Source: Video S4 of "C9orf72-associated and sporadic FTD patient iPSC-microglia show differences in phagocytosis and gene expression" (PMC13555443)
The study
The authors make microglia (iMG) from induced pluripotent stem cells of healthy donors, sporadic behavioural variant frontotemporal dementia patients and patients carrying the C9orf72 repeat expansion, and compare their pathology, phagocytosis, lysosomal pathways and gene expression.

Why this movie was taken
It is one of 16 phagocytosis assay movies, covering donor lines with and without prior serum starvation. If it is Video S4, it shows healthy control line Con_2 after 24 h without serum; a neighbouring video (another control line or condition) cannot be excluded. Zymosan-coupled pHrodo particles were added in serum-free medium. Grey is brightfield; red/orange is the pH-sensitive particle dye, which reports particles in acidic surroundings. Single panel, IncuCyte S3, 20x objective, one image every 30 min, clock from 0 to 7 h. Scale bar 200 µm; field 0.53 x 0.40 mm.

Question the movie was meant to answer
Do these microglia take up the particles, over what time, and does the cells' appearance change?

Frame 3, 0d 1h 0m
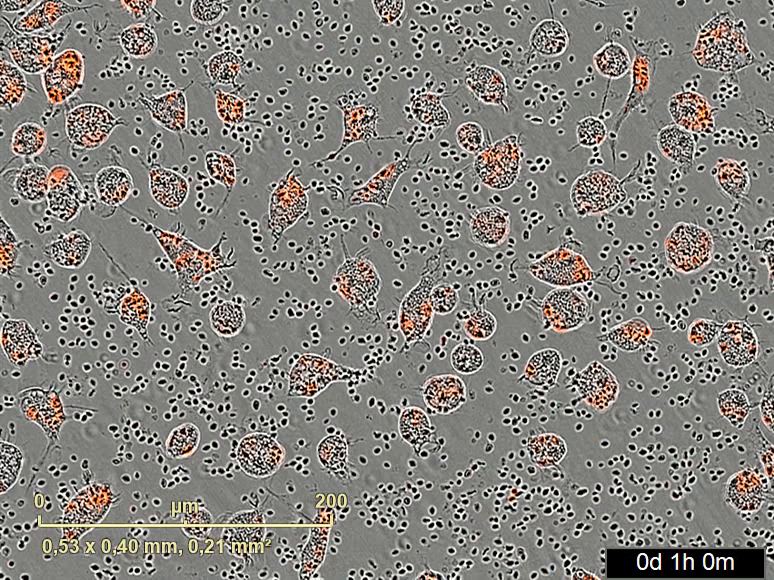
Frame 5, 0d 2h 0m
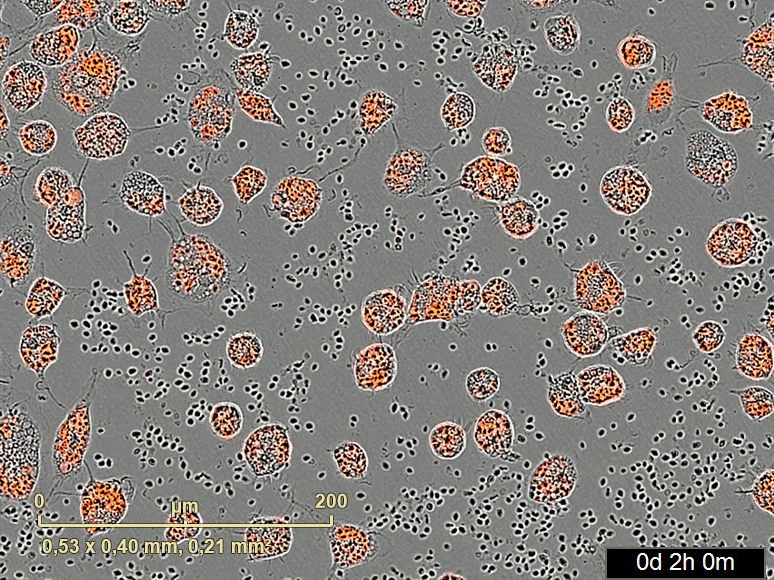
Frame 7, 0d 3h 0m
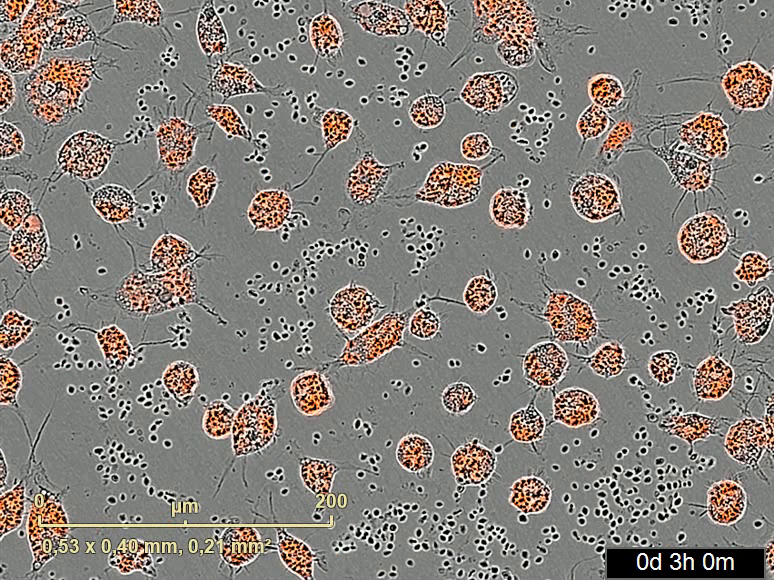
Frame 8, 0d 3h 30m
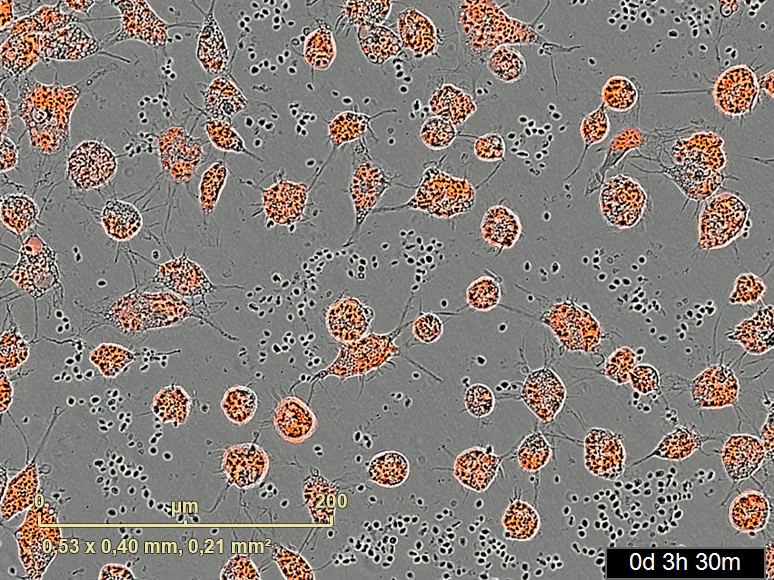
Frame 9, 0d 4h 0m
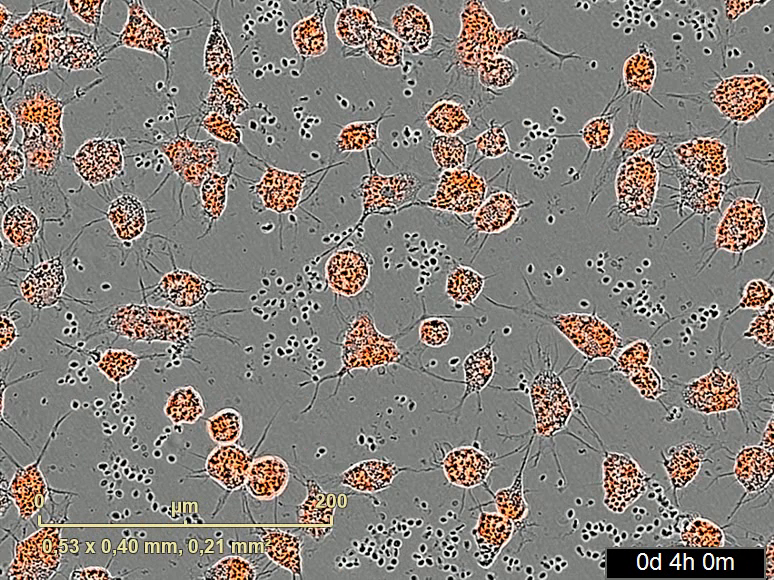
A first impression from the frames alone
An early-loaded, nearly stationary microglial cell may be taken over by its neighbours, together with its acidified cargo. Frames: a slender cell is packed with pHrodo signal by 30 min, ahead of most cells. At 3-3.5 h it appears as a small, smooth-textured, evenly labelled body without the coarse granules of its neighbours, and it stays near the same place while others move. From 4 h a vesicle-rich cell and then several others press against and over it. By 6 h it can no longer be separated from the cluster, where a compact bright body is visible. At 7 h a small bright body lies beside a cell crowded with clear vesicles. Established knowledge: microglia can engulf dying or stressed cells, including other microglia, and spilled or transferred cargo would keep a pH dye bright only in acid compartments. Inference: the early, diffuse signal and lack of movement may mark a failing cell that is then engulfed. That would pass already acidified zymosan to a second cell, so the assay would count one meal in two eaters. Identity inside the crowded cluster is uncertain, and simple overlap remains possible.

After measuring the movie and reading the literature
Bright flat microglial cell disappears into a crowd
One thin microglial cell that took up particles early is lost from view when bulky neighbours crowd over it, but it was moving and reshaping until then, and nothing shows that it died or was eaten.

First, the limit: this is one cell, and the test that would decide its fate (membrane labels, a death dye, depth or faster imaging) is not in the data. Overlap is an inference.

The candidate is a thin, spread microglial cell that takes up zymosan early and is later lost among bulkier neighbours. Was it dying and eaten, or covered?

The early uptake is real. Its red signal ranks 5th of 79 bright spots at 30 min and stays in the top six until 4.5 h, though it was only partly filled at 30 min. The labelled zone is the middle of a flat cell whose clear sheets and processes reach well beyond it, a spread shape rather than a shrunken one.

The claimed lack of movement fails. The stage jumps by up to about 40 um. After correction the cell's median step is 8.8 um per half hour, against 9.5 for the field; it is below the field median in 4 of 9 intervals. Its largest step is partly a change in label distribution. At 5 h it is stretched, with a long process to the right.

From 5.5 h it cannot be separated from the cluster. A broad tail with orange at its base sticks out below the left cell, but is not clear at 5 h, and its owner is inferred. Compact bright bodies at 6 and 7 h lie within about 11 um of each other, and about 31 um from the cell's last sure position. Those at 6-6.5 h exceed the 99.5th percentile of red in the field, which would fit a condensed remnant as well as stacked cells. This speaks against my reading. No frame shows enclosure.

Comparisons chosen by eye favour overlap. Two of two flat, evenly labelled cells persist to 7 h, one in this movie and one in mmc18 that is crowded in the same way. One bright round cell pressed on a vacuole-rich cell at 6.5 h is clear of it at 7 h. No blind count was made, and four of the five other movies were seen only as whole fields.

The paper does not discuss the event; Figure 6 plots whole-well red area and intensity, so transferred cargo would not by itself be counted twice. Bead transfer by macrophage cannibalism (PMC6571464) and microglial cannibalism (PMC11524473; PMC9592609) are in print.

I put overlap of a living flat cell at about 85% and engulfment at about 8%. Engulfment is not excluded, but nothing here requires it.

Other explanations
1. Engulfed with its cargo between 5 and 6 h: about 0.08. For: lost at frame 12; very bright compact bodies in or against a vacuole-rich cell at frames 13 and 15; the bright spots of frames 13-15 lie within about 11 um after drift correction. Against: extended and reshaping at frame 11; the frame-13 body lies about 31 um from the cell's last sure position (from a check coordinates); no enclosure is seen; the body is at the cell margin with its own spiky outline at 7 h.
2. The compact body is another small bright cell that arrived (such cells are common), and the slender cell is one of the separated cells at 7 h. This is a form of overlap, included in the 0.85; the 31 um gap favours it slightly over the same cell rounding up.
3. Death and detachment without being eaten: about 0.04. No debris seen.
4. Part of the cargo passed on by nibbling or nanotubes: about 0.03. Untestable here.
5. Artefact: stage drift explains the apparent lack of movement and the overlay partly explains the even look; neither explains the disappearance.

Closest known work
Nearest, PMC6571464 (opened, passages): time-lapse of mouse macrophages shows apoptosis, then efferocytosis with phagocytosed latex beads passed to the eater, over 8-32 h. The same process as proposed; differs in cell type, cargo and identified deaths.
PMC11524473 (opened, passages): in zebrafish, phagocytic microglia die and are cannibalised by other microglia.
PMC9592609 (opened, passages): cultured mouse microglia engulf pHrodo-labelled microglial debris in vitro.
PMC5012892 (opened, passages): IncuCyte pHrodo assay of macrophages, including zymosan; those passages raise no cell-to-cell transfer problem.
PMC8527836, PMC9302974, PMC1988836 (search abstracts only): cargo passed between microglia through nanotubes; fungi passed between macrophages.
Left as new: nothing shown. Only the combination of human iPSC microglia and acidified zymosan would be new, and this movie does not show transfer.

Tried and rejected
Phase correlation was cross-checked with free-particle displacement peaks; they agree for most steps, but particle matching failed for 6-7 (outside its window) and 14-15 (too few particles) and was weak for 1-2 and 9-10 onwards with few particles. 'Even label' and 'no movement' as death markers: rejected. Area of the compact body (45-165 um2) as a test of condensation: rejected, because its threshold differs from that used for the flat cell and frame 14 merges with the underlying cell. Dense movies mmc3, mmc4, mmc7 as single-cell controls: too crowded. Not run: a blind count of flat cells that vanish across movies.

